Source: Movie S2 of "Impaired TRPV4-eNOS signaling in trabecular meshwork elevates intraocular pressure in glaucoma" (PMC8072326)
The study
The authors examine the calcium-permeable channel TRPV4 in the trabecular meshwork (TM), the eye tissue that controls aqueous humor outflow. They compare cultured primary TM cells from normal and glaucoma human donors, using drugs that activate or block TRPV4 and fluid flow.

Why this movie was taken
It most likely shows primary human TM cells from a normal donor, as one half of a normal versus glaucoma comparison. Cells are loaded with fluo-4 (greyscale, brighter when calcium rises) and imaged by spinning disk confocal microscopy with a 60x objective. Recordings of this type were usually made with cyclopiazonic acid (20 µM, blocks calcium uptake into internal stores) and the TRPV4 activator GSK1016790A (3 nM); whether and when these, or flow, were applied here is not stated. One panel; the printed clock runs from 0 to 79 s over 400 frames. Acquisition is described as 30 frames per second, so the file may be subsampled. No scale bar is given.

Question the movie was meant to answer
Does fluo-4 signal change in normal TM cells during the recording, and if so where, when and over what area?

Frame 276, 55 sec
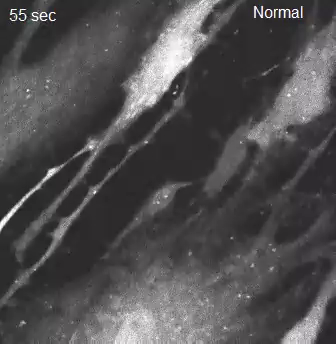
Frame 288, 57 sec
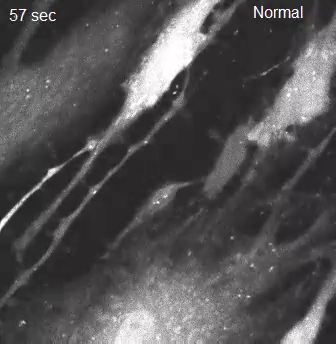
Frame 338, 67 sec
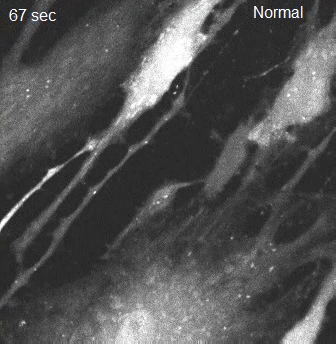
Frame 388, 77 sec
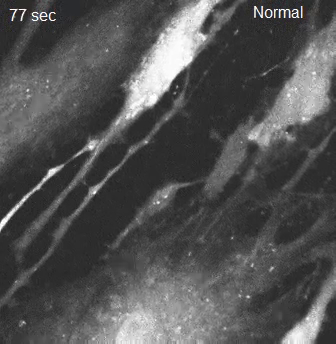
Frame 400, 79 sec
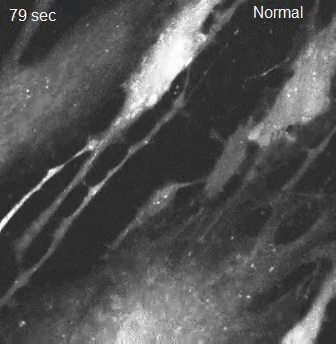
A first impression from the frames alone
The fork and its strand to the spindle brighten with the spindle while other thin processes dim. Seen: from about 55 to 58 s the fork and the curved strand reaching the spindle's edge become distinctly brighter as the spindle approaches saturation. The earlier measurements have the spindle's own process and the bright slender process dimming over these seconds, so one focus shift affecting thin structures would not readily explain the fork. Inference: calcium may pass between spindle and fork through open cytoplasm. The strand could be a branch of the same cell or an intercellular bridge; tunnelling-nanotube-like bridges have been described between trabecular meshwork cells in other work. Light spread from the very bright spindle is a competing explanation.

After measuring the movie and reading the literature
Fork and strand brighten with unconnected cells
A small fork and the fine strand linking it to a bright cell brighten strongly at about 55-58 s, but at the same moment so do six of six other cell bodies measured that have no visible link to that bright cell, so the shared timing does not show calcium passing along the strand; whether the shared change is focus, a general calcium rise or both cannot be told from this movie.

First, what went against my reading. Fork and strand rise 1.64-fold, more than any of 368 control tiles elsewhere, and the fork exceeds what its position predicts (log2 0.71 against 0.30). A purely shared change therefore does not explain everything. The test of puncta sharpness gives only weak support for a focus shift: 45 of 100 narrow, 22 widen, median ratio 0.97. After the rise the strand follows the spindle closely (r=0.93).

The brightening itself is real. It is far above noise, there is no drift, and fork and strand are not saturated. The spindle's own process does dim at both places measured, but the beaded process below the fork brightens, so thin processes do not all behave alike.

The bridge inference rests on shared timing with the spindle, and that timing is not special to the fork. Six of six other bodies rise in the same three seconds, and one component carries 98.5% of the variation in seven bodies. On the tile grid 208 of 368 rise and 42 fall, 31 of those 42 at lower left. The dimming spindle process runs toward that region, so opposite signs in two thin processes do not exclude a focus or tilt change.

The strand's close following of the spindle is matched by the unconnected top-right cell and tongue (0.95, 0.97), so it does not show a link. The fork follows poorly (0.31), which does not suit free sharing, though one edge of the spindle itself is as poor (0.32) while four other spindle areas reach 0.84-0.96. Mid-strand rises last, but the strand's ends have wide intervals and compression blurs small delays, so order proves little. Light spread is unlikely: off-strand points change by 4 grey levels at most, the strand peak by about 17. No front from the process's own event reaches the fork.

What is seen is co-brightening across the field; its cause is untested. Focus, an agonist-driven calcium rise (GSK101 evokes calcium fluctuations in these cells) and illumination remain open. I chose 'artefact' because the apparent fork-spindle coupling is mostly what a shared change would produce, not because focus is proved.

Fig. S5 already reports sparklets in nanotube-like tubes in this movie, and calcium passage through nanotubes is known in retinal pigment epithelial cells. What remains is an untested possibility from one fork in one movie. A z-stack, a reference dye or dye transfer would decide it.

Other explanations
1. Calcium passing between spindle and fork through the strand, about 8%. For: the three rise within about 1.7 s; the strand tracks the spindle afterwards (r=0.93 middle, 0.96 top, 0.88 low; frames 292-375); fork and strand rise most. Against: the unconnected top-right cell and tongue track the spindle equally well (0.95, 0.97); the fork hardly does (0.31; sub-areas 0.48 and 0.22), although the spindle's own lower edge is also poor (0.32) while 4 of 4 other spindle areas reach 0.84-0.96. Mid-strand rises last, but strand top and low-end intervals overlap the spindle's or nearly so; order is not decisive. After removing four unconnected bodies the partial correlation with the spindle over the rise is 0.39 (fork) and 0.56 (strand), yet 0.60 for the unconnected bottom-right cell; later it is 0.11 and -0.07.
2. Local calcium entry in the fork and its process, about 12%: explains the excess and the separate later course; no independent test.
3. Light spread from the spindle, about 3%: of 4 off-strand points, comparing frames 230-256 with 288-299, two are nearly flat (47.4 to 47.3; 50.6 to 51.6) and two rise by 2-4 grey levels (46.7 to 50.6, near the neighbouring filament; 54.0 to 56.9, left of the strand), against about 17 for the strand peak (70 to 87).
4. Spread along the beaded process from its event at frames 259-280, about 5%: no front reaches the fork; the event stays within about path 65-165.
5. Compression alone, about 2%: too small for x1.6.

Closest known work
Nearest: PMC8072326 (opened), the source itself, same movie: local TRPV4 sparklets in nanotube-like tubes; not spindle-fork co-brightening. PMC3310865 (opened, passages): calcium signals crossing nanotubes between ARPE-19 retinal pigment epithelial cells after mechanical stimulation; same proposed process, different cell and a defined stimulus. PMC7171654 (opened, passages): review; TM cells form nanotubes that move vesicles and mitochondria; calcium passage between TM cells not in the passages found. PMC7693753 (opened, passages): TM nanotubes in actin dye, no calcium. PMC9008486 (opened, passages): GSK101 evokes calcium fluctuations in TM cells; no strand. PMC3469499 (search opening only, not opened): neuron-astrocyte nanotubes and calcium. Left as new after these: nothing established; only the untested possibility of calcium sharing through a TM strand.

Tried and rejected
Strand narrowing as proof of focus: weakened, because the widest value (1.74 px) comes from a heavily compressed window; matched windows give 1.59 to 1.38 px. Puncta widths (100 of 403 candidates fitted): median nearly unchanged. High-pass texture rises with encoder grain, so not used. Order of rise as proof against conduction: downgraded, wide intervals at both strand ends. Lag correlation: fork leads the spindle by 1-2 frames, strand trails by about 1; at the codec limit. Kymograph front from the lower swelling to the fork: none, though the same kymograph shows the local events at path 65-165 and about 170. Fork Gaussian amplitudes discounted because the background term traded off against them.

